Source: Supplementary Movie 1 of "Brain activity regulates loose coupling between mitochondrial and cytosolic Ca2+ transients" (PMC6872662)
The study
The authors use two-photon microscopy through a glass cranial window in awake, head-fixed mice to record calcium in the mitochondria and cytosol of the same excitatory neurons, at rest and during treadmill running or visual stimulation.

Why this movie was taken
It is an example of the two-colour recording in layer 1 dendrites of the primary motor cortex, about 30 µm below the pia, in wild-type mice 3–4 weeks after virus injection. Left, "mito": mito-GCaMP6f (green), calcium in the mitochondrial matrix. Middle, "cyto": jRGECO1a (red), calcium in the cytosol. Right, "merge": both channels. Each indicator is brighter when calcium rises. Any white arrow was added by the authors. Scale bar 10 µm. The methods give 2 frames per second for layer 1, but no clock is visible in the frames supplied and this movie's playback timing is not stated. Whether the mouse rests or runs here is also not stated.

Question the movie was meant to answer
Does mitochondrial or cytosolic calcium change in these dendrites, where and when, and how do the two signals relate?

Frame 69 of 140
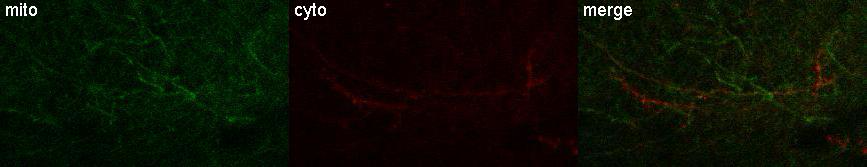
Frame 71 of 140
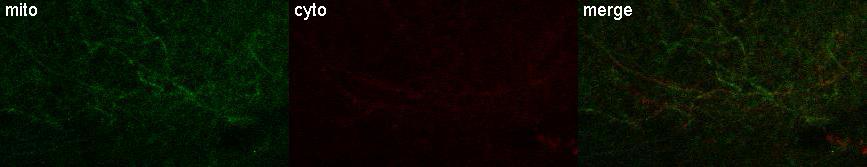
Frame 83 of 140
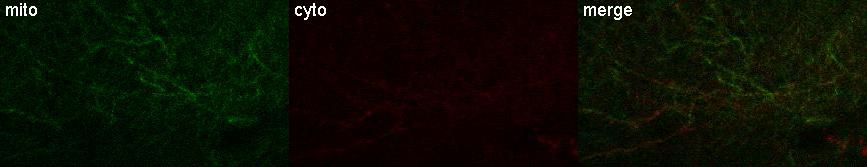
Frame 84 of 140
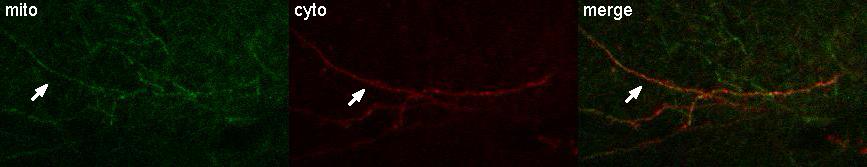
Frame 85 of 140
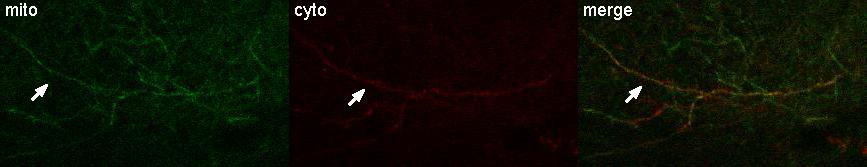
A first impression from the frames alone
One dendrite passes calcium to its mitochondria only at its largest event, in an all-along-the-shaft step. Seen: jRGECO1a fills this shaft at frames 63 and 70 with no mito-GCaMP6f change; at frame 84 the largest cytosolic rise comes with a mito-GCaMP6f step along more than 60 µm within one frame, and unconnected mitochondria do not step. Known: the uniporter has a calcium threshold set by its regulators. Inference: uptake is gated per event and recruited across the arbor at once, because the same mitochondria serve as their own control. Only one coupled event is seen.

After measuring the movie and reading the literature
Mitochondria ignore smaller calcium events, answer a large one
In one dendrite of an awake mouse, two calcium surges left its mitochondria without a detectable response, while a third, larger surge filled them with calcium along about 70 micrometres at once; this is the "coupled event" the authors themselves marked and analysed.

This rests on one dendrite in one movie. Uniporter dependence and graded stimulation cannot be tested here, and the two somas I measured in Movie 2 do not follow a "largest event only" rule.

A long layer 1 dendrite crosses the field. Its cytosol lights up along its length at frames 63, 70, 84 and 87, with peaks on the left half of 13.6, 18.1, 29.7 and 19.6 over a baseline of 3.3; the right half also peaks at 84. Its mitochondria do not follow in proportion: at 63 and 70 their signal moves by less than 1 unit, then jumps by about 8 at 84, against a null SD of 0.71. Proportional uptake would have given about 3 and 4.5, which the test would catch in 93% and 100% of cases; a rise of 2 would be caught only half the time. All 11 segments step, 10 of them at 84 and the last by 85, and none rises at 63 or 70. The path is about 71 µm. The signal has not decayed by frame 140. Pooled bright mitochondria elsewhere stay at 20.3 and 20.2, although one object at the left edge rose. The first reader's observation is right.

One correction: a thin vertical process meeting the shaft lights up at 87 and 89, and its mitochondria step then, by 3.2 against at most 1.3 on 72 other lines. It is a second coupled event. Branch or crossing dendrite cannot be told.

The interpretation is partly supported. A steep, threshold-like response is the simplest reading, but frame 84 is largest in peak and integral and last of a series, so amplitude, duration and history are confounded, and a steep graded response or sensor non-linearity also fits. "Recruited across the arbor at once" needs no extra mechanism, since the cytosolic signal fills the shaft in the same frame. In Movie 2, one soma hardly responds to near-equal later transients, and another couples at 4 of 6 events.

The source paper reports this. Its supplement labels this arrow a coupling event; the text says most cytosolic transients lack a step and coupled ones are larger. Figs 2e and 3a show the same pattern, the plateaued shape is in Supplementary Fig. 2, and a reviewer called it a threshold. Slice work later showed frequency-dependent uptake (PMC9440007; PMC8906805). Unreported are the 71 µm extent, against about 15 µm, and the later vertical process: single cases of modest interest.

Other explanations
1. Supralinear but graded uptake, or the sensor's own non-linearity, with no true gate (about 40%, overlaps with the best explanation). A power of about 2.3 predicts about +0.9 at 63 and +2.1 at 70. A +2 step would be caught only about half the time by the 1.7 limit, so this is disfavoured at 70 (observed -0.85) but not excluded. The peer reviewer raised the same sensor problem.
2. Recent history or CaMKII priming (about 25%). At 2 frames per second, 70 to 84 is 7 s, outside the paper's 5 s window, but movie timing is not stated.
3. Probabilistic coupling, the largest event coupled by chance (about 15%); the paper reports about 3% fidelity at rest.
4. Focus shift or motion (under 3%). A registration jump near frame 80 precedes the step; pooled control mitochondria do not step and the change persists.
5. Red-to-green bleed-through (under 2%). Green stays up after red falls, and does not rise at 63 or 70.
6. Matrix pH (about 5%). Not testable here; the authors' mito-pHtomato control argues against it, but my reading of Movie 3 was inconclusive.
7. Added arrow or display scaling (under 1%). The arrow is present only at 84-87; the step continues.
For the vertical process: crossing dendrite of another neuron (about 50%) or branch of the same one; undecided.

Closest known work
Nearest: PMC6872662 (source, opened). Same movie, same event, same claim, plus population statistics. Differs in giving about 15 µm as dendritic length and in calling coupling probabilistic rather than a peak threshold.
PMC9440007 (opened, passages): slice patch-clamp; matrix uptake largely absent at low firing rate, an apparent firing-frequency threshold, MCU-dependent and long-lasting. Same threshold idea with spikes controlled; differs in being in slices.
PMC8906805 (opened, passages): slices; mito response grows with spike number and frequency; a single spike gives a cytosolic but no mito response in dendrites; mitochondria of nearby inactive cells do not respond. Same control logic; differs in being graded and in slices.
Left as new: only the length of this one event and the separate timing of one neighbouring process. Other search hits were not opened.

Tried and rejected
Focus shift, bleed-through, arrow overlay, global brightness change and drift were checked and rejected as the cause of the step. The first control-mask attempt returned NaN and was redone. Following the left curved dendrite active at frame 18 as an uncoupled comparison was abandoned: its mask overlaps the arrow at 84-87 and early drift spoils its green baseline. Maxima of 250 at 84 and 87 in that call are the arrow, not signal. A travelling wave along the shaft was looked for and not resolved. Movie 3 as a pH negative was inconclusive. My first wording, that supralinear uptake was clearly disfavoured at frame 70, was weakened after the detection test.

